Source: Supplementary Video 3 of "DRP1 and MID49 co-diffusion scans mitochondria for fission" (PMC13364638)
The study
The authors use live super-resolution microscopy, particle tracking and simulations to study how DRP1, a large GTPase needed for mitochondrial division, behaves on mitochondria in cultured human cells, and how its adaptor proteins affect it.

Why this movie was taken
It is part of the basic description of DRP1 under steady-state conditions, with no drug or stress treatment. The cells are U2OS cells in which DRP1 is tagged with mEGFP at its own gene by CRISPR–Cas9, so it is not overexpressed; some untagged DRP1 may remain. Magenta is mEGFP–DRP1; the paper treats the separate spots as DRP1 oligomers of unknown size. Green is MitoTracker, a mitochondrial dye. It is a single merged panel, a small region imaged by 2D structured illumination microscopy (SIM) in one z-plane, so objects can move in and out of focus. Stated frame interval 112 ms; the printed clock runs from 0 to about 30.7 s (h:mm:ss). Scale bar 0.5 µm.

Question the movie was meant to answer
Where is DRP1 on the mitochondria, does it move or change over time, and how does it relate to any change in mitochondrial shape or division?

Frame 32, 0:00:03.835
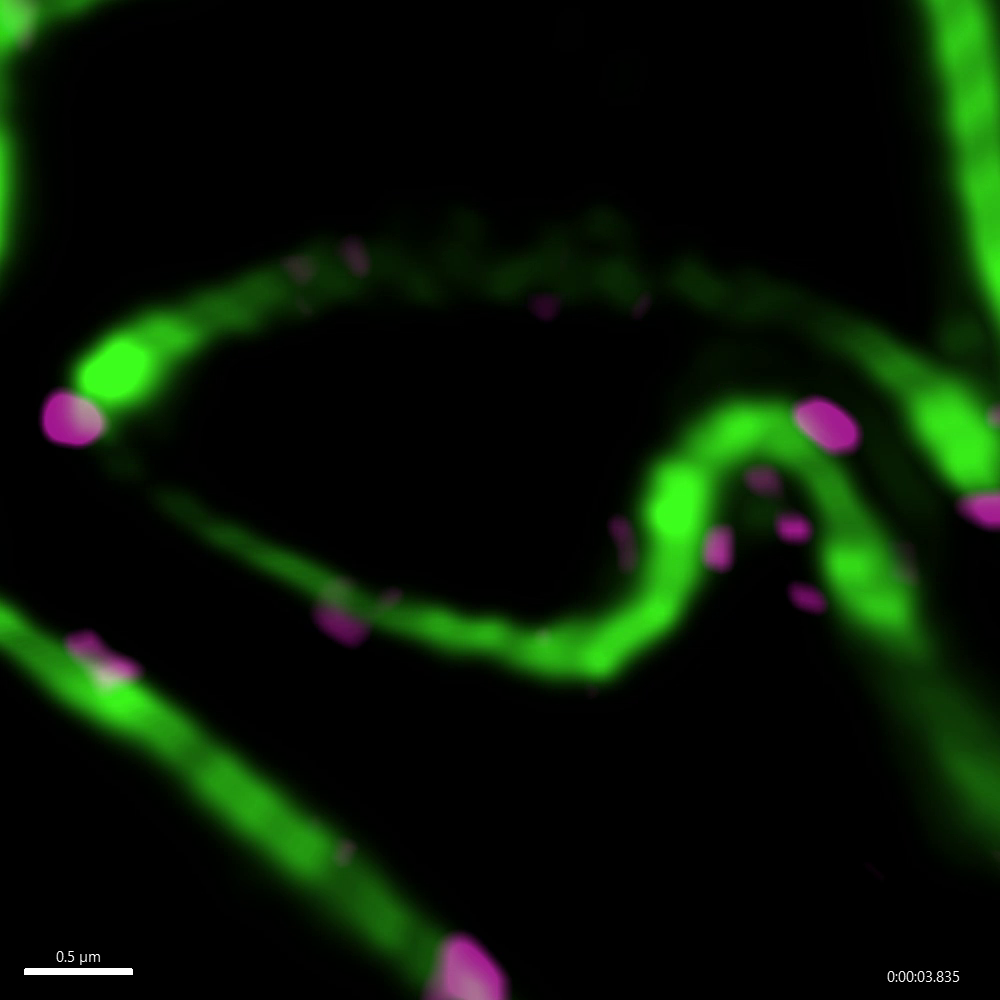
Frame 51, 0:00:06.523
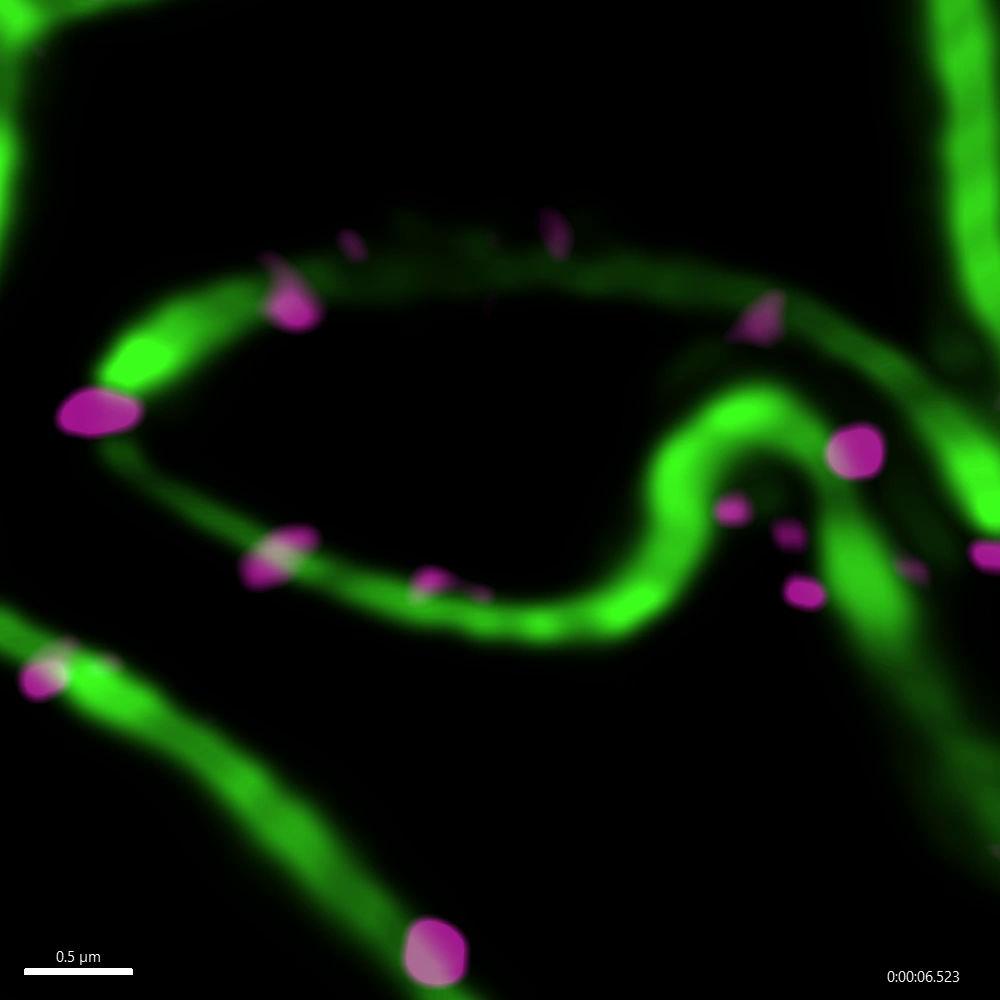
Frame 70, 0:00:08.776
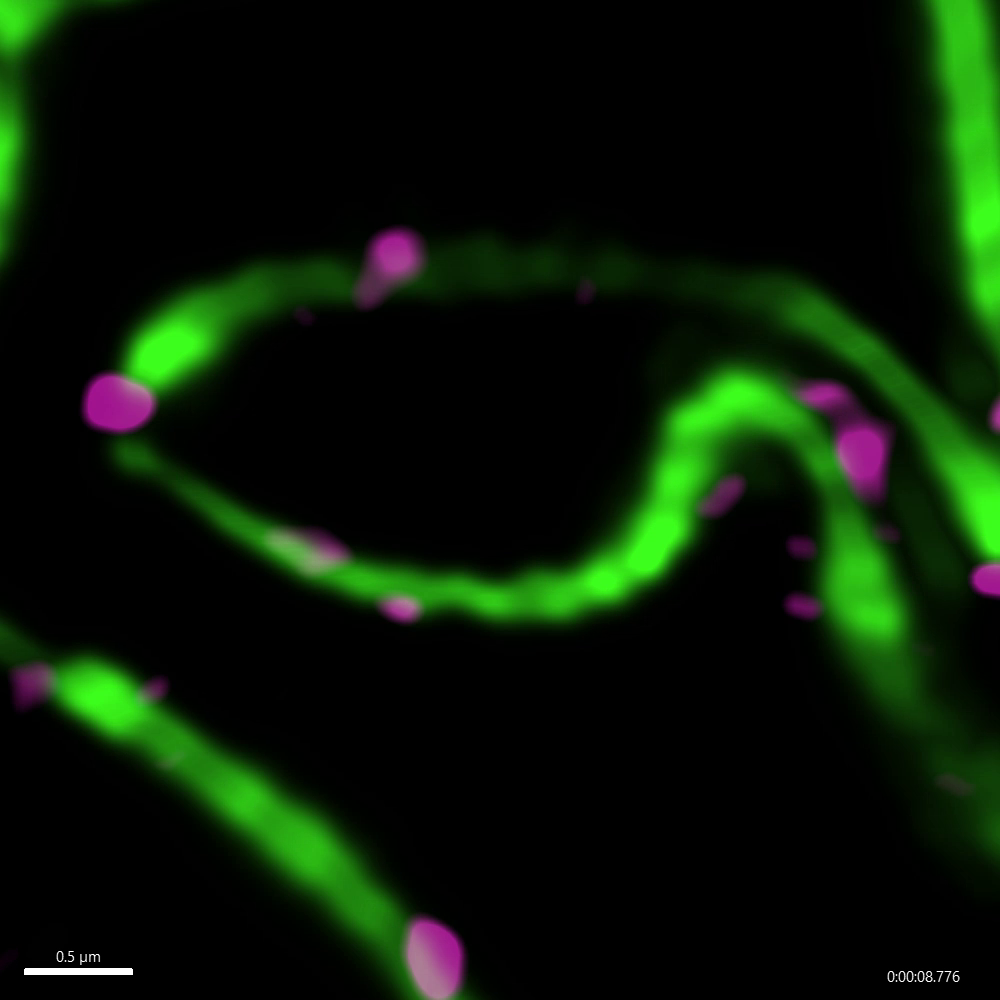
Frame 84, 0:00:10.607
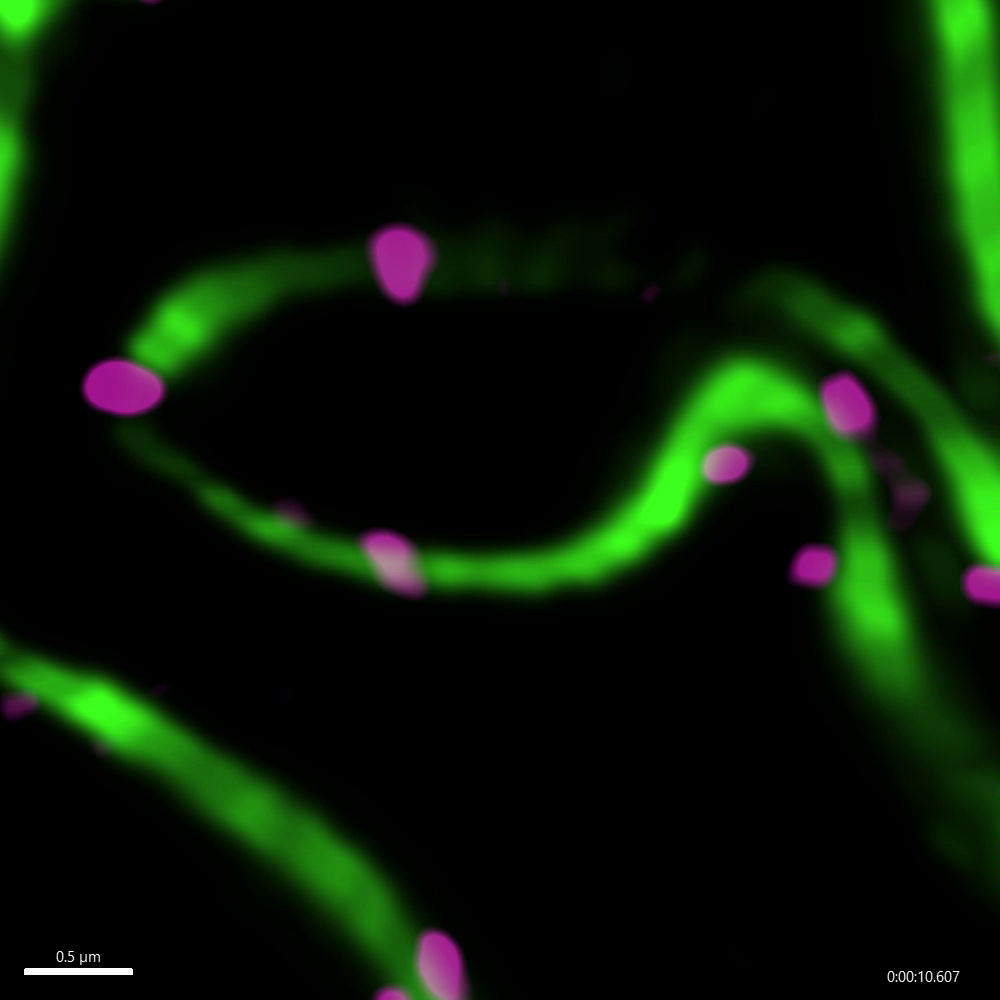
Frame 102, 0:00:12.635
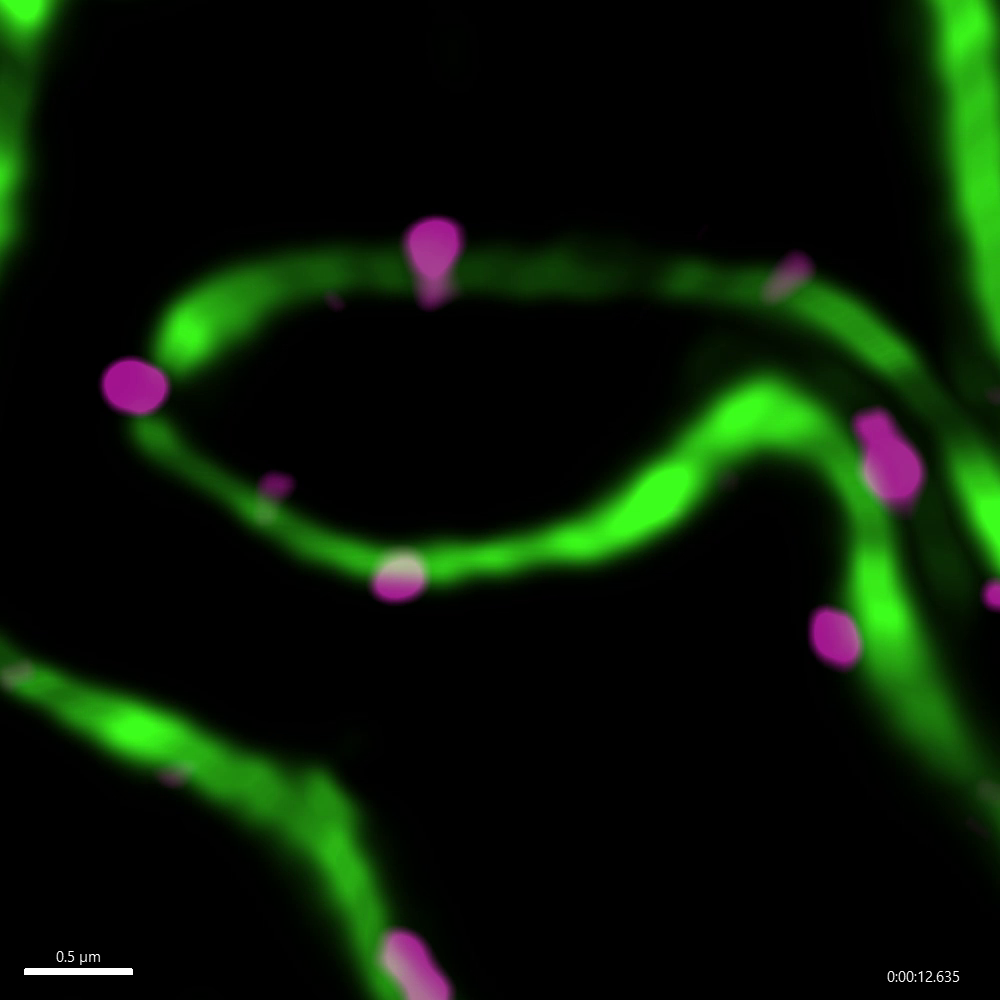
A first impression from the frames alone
A DRP1-capped mitochondrial end appears to receive another mitochondrion's tip, hold it for about 20 s, then part at the same DRP1 body. DRP1 caps the tip before the arm's MitoTracker reaches it (about 4.4 s). The same assembly seems to persist there, stays mostly compact while tip and arm move as one, and splits between the two ends at about 26.9 s. If the early gap was real, DRP1 left on an end marked where a contact or fusion formed and was later undone, rather than being recruited to a continuous tubule. From other work, fusion and fission machineries can share ER-marked sites, so join-and-recut at one persistent DRP1 body is plausible. The alternative is one mitochondrion whose thin link was out of focus at first. Dropped time points around 3.3-5.6 s weaken the view of how the gap closed.

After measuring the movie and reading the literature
Apparent mitochondrial docking is probably a hidden link
In one event a mitochondrion seems to be caught by another one's DRP1-capped end and then cut loose there, but the missing link more likely just lay outside the focal plane at first, leaving an ordinary DRP1 division that the paper already shows.

The deciding test, a z-stack or a content-transfer marker, is missing and cannot be run, so what follows is a judgement on one event.

A thin mitochondrial arm seems to reach the DRP1-capped, swollen end of another tubule about 4 s into the movie, stay attached while both move together, and separate at the same DRP1 body at about 26.9 s. That sequence is in the pixels. MitoTracker between bulb and arm is nearly absent through frame 31 and clearly present from frame 34. One DRP1 spot can be followed from frame 1 to 217, then stretches and splits, leaving a piece on each new end. There are no spliced or repeated frames, though time steps are longer while the gap closes.

What is not supported is that two mitochondria came together. The arm's visible end shifts by only about 0.2 um, while a dim bead appears beside the bulb at frame 30 and fills the gap from within. The arm's early end fades over 0.3-0.55 um in 10 of 10 frames, whereas in 8 of 8 later profiles the two truly cut ends drop within 0.06-0.11 um. The upper tubule dims and recovers nearby while a reference tubule is steady, and shows near-gaps that later prove continuous. In a single plane with black clipped to zero, a gap is weak evidence of separation.

Several measurements go against me. The gap reads zero for most of frames 14-30. It already exists at frames 1-5, when the nearby tubule is bright, and it closes faster than that tubule recovers. Brightness of the two does not correlate. The arm's outermost bead, taken alone, ends within about 0.15 um. I therefore put a pre-existing link, first out of focus, at about 65%, with a drawn-out or re-widening neck next.

The fission is real, and the paper already shows it. Extended Data Fig. 2g presents this event from 10 s onward, leaving out the gap; text and Fig. 1h report DRP1 dividing between daughter tips. No joining was seen in sampled frames of Videos 2 and 7 (0 of 2); Video 1 is the same field.

Docking and re-cutting at one site would fit the field: Mfn1 and Drp1 share nodes where tips fuse, SLC25A46 foci mark fusing and newly cut tips, and fusion followed by fission is frequent. No passage I read follows one DRP1 body through both. This movie cannot supply that case, so I leave it 8% and a low interest score.

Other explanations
Real approach and tether or outer-membrane contact without matrix fusion, later released: about 14%. For: black gap, then joint movement with DRP1 as hinge; sharp outermost bead. Against: arm moves only about 0.2 um; signal appears mid-gap. MitoTracker cannot test it.

Real fusion of two ends at a DRP1-marked end, then re-fission at the same spot: about 8%. For: fusion followed by fission is known, and Mfn1 and Drp1 can share nodes. Against: as above; no content-transfer evidence.

Thin tubule drawn out of the bulb toward the arm, or re-dilation of a very thin in-focus neck: about 13%. For: the dim bead emerges from the bulb side at frame 30, and the gap is black before that. Against: nothing decisive; it cannot be told from a link rising into focus. A re-dilating neck would again be one mitochondrion.

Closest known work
Nearest: PMC13364638 (source, opened): same event shown as fission with DRP1 splitting to both tips; the early gap is not discussed in the passages read. Left as new: only the unproven early joining.

PMC9725753 (opened, passages): ER-linked nodes carry both Mfn1 and Drp1 in U-2 OS cells; tip-to-middle fusion lands at such nodes, and tip-to-tip fusion is counted. It differs: no single persistent DRP1 body followed through join and re-cut in the passages read.

PMC10052876 (opened, passages): SLC25A46 foci at mitochondrial tips co-localise with DRP1 and OPA1 and mark nearly all fusion and fission events, scored at tips before fusion and after fission. It differs: the tracked protein is SLC25A46.

PMC3359327 (opened, passages): fusion followed by fission ('kiss and run') is frequent in HeLa and MEF cells; images 15 s apart; no DRP1 imaging in the passages read.

PMC4755738 (opened, passages and abstract in search): maturing, motile Drp1 oligomers that need not lead to fission; no joining at a Drp1-capped end in the passages read.

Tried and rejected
Splice or duplicate frames as cause of the gap closing: none found; longer intervals in frames 27-40 are real but each is 0.18 s. Correlating link brightness with the upper-tubule minimum: no correlation, confounded by masking of DRP1 columns; counted against the focus reading. Total bulb intensity over time: the fixed window loses the moving bulb, so any drop is not quantified and is not used. Minimal-path profiles after frame 60 missed the DRP1 joint and were dropped. A zero in the upper tubule at frames 173-181 looked like a positive control but came from subtracting DRP1 (minimum about 13-14 when masked), so dropped. DRP1 intensity at the split: near the display ceiling, so the equal split is not tested. Haze as proof of a link: too faint.

